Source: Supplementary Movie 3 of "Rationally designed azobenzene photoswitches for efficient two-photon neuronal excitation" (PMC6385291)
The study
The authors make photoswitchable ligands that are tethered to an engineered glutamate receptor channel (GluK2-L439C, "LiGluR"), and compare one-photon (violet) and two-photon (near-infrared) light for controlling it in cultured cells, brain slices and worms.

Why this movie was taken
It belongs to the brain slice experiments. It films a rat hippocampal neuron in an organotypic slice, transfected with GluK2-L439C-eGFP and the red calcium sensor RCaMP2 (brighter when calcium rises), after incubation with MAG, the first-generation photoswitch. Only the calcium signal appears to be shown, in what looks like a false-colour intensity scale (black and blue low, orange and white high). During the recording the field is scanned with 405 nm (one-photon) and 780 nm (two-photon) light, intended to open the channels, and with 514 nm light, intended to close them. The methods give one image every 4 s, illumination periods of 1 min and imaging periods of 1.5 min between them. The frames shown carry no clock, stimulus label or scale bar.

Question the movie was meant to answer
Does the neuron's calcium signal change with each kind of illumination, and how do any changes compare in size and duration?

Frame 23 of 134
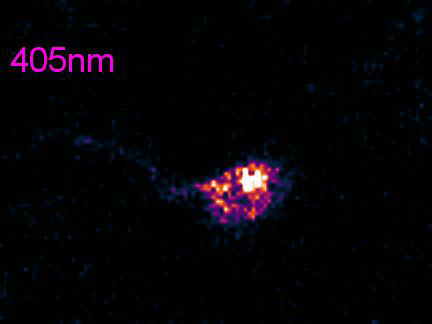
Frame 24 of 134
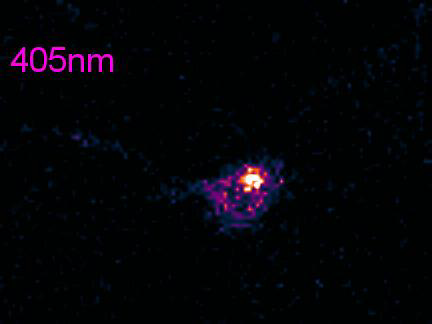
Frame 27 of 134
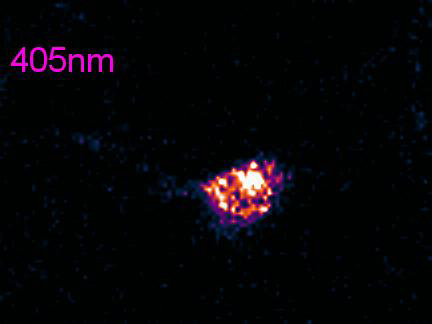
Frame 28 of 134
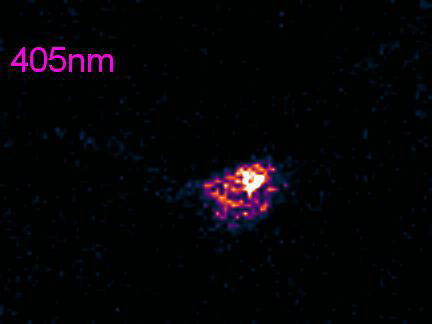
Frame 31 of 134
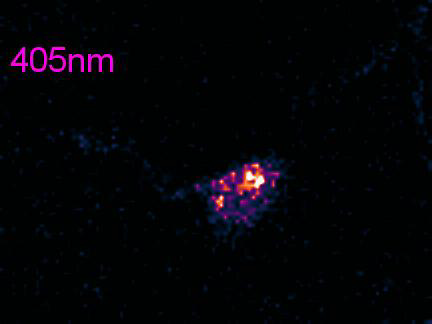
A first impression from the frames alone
Calcium rises twice under violet light, then largely subsides while the light is still on. The frames show RCaMP2 jumping across the soma in frame 23, dropping in 24, reaching its highest level in 27, dropping again in 28 and settling close to rest by 31-37, all under the 405 nm label. From earlier work, cis-MAG is stable for tens of minutes in the dark, so a plateau lasting until 514 nm would be the simple expectation. The swings far exceed the resting flicker. Inference: intermittent bursts of firing admit calcium through voltage-gated channels, then LiGluR desensitisation, depolarisation block, calcium-channel inactivation or recruited inhibition ends the entry. The 488 nm imaging scans could also return MAG to trans between violet scans, so the swings may reflect a contest between the two beams. Either way, switch state and calcium seem to separate within seconds in this neuron.

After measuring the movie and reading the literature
Neuron's calcium spikes twice, then fades under violet
In one neuron, violet light meant to open an engineered glutamate channel makes calcium jump twice within 20 seconds and then mostly fade while the light is still on, a trace the paper already plots in its Figure 6b.

The first reader saw correctly, in one neuron and one violet epoch. Calcium across the soma jumps in the first violet frame, falls back, climbs to a higher peak 16 s later, and is down to 0.15 of its peak by the end of violet, before any closing light. Over rest, in display units, frames 23-29 read +1.15, +0.20, +0.54, +0.66, +1.72, +0.84 and +0.28; nothing outside violet exceeds +0.18. A small tail remains until frame 38. The whole soma rises together, the cell hardly moves and the background is steady, so focus, gain or scan faults are unlikely.

Whether this is typical is less clear. The only other slice neuron filmed, with a different switch, lets calcium fall under 780 nm (0.44 of peak late in the light) after a small peak, a dip and a larger peak, but holds 0.88 under violet. So fading before green occurs in 2 of 3 responding epochs, and under violet in 1 of 2 neurons. The paper's mean of three MAG neurons also falls during violet, though its bars are loosely timed.

The cause is untested: no voltage or current was recorded in these neurons and no blockers were used. I favour receptor desensitisation at about 50%. Concanavalin A was left out in slices, without it the current nearly vanishes in HEK cells, and HEK averages with MAG hold through violet. Against this, only 13 of 22 responding HEK spots in Movie 1 hold at least 0.7 of their peak through the first violet pulse, and 5 of 11 in the second. Desensitisation in milliseconds also does not by itself make two peaks 16 s apart. Depolarisation block, calcium-channel inactivation or inhibition fit the seconds-long course and remain open. A contest with the imaging beam is less likely: most HEK spots keep their signal under green imaging every 3 s, and the paper gives two different slice imaging wavelengths. Neurons with the sensor but no LiGluR did not respond, so the response itself needs the channel.

The finding is not new. Figure 6b plots what is almost certainly this cell, both peaks and the early fall included, and the Discussion states that tethered switches open and then close channels by desensitisation, though of the newer switches. The text credits green light with ending responses; in this cell most of the fall came first. Earlier work reported fast LiGluR desensitisation and also bistable light-driven firing. The only unplotted detail, a process that brightens in the first event but barely in the second, rests on two frames.

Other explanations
(a) Depolarisation block, calcium-channel inactivation or recruited inhibition ends entry: 35% as main cause. For: intact network with no toxins; fits the seconds-long time course and the difference between Movie 4's two epochs. Against: nothing direct; untested.
(b) Imaging light resets MAG between violet scans: 8%. For: 488 nm for 343 ms every 4 s in the SI. Against: main Methods give 561 nm for RCaMP2a; most HEK spots keep their signal while imaged at 514 nm every 3 s; a steady contest should not fade.
(c) Focus, gain, light leak or frame flicker: 3%. Against: checks. For: other movies do show light-linked artefacts, a two-frame flicker shared with background in HEK Movie 1 and a background rise under 780 nm in worm Movie 7; neither pattern is seen here.
(d) Other causes, including chance spontaneous activity or internal store release: 4%. No event above +0.18 in 119 non-violet frames and onset in the first violet frame, but there is only one violet epoch.

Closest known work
Nearest: PMC6385291 (source, opened), same trace in Fig 6b and the desensitisation idea in the Discussion. Left as new: only that the double peak and early fall are not described in words, and the faint process detail.
PMC4735401 (opened, passages): LiGluR shows fast, pronounced desensitisation on photo-activation, yet in cultured hippocampal neurons gives bistable depolarisation with more firing under violet, reversed by green. Same receptor and light logic; differs in recording voltage in culture. The bistable depolarisation speaks against a fade being inevitable.
PMC3604637 (opened, passages): LiGluR in hippocampal neurons and chromaffin cells with concanavalin A; non-desensitising calcium current, and calcium-channel currents that inactivate.
Reiner and Isacoff 2014 (PMC4041372, cited in PMC4735401; not opened).
PMC3416767 (title and opening only): model of depolarisation block.

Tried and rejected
Drift, focus, partial-scan, background leak and saturation. Two-frame flicker as in HEK Movie 1. 'HEK cells with MAG all hold a plateau': rejected after counting, 13 of 22. HEK imaging interval 'every 4 s': wrong, it is 3 s. 'The two-peak onset is general': rejected; Movie 4's small rise before its violet response is in frame 22, one frame before the label. A first coarse neurite mask suggested a clean soma/process split; distance rings with a halo control showed that near-soma signal in frame 27 may be glow. Worm movies are weak tests: other animal, concanavalin A, shorter light, some light leak.

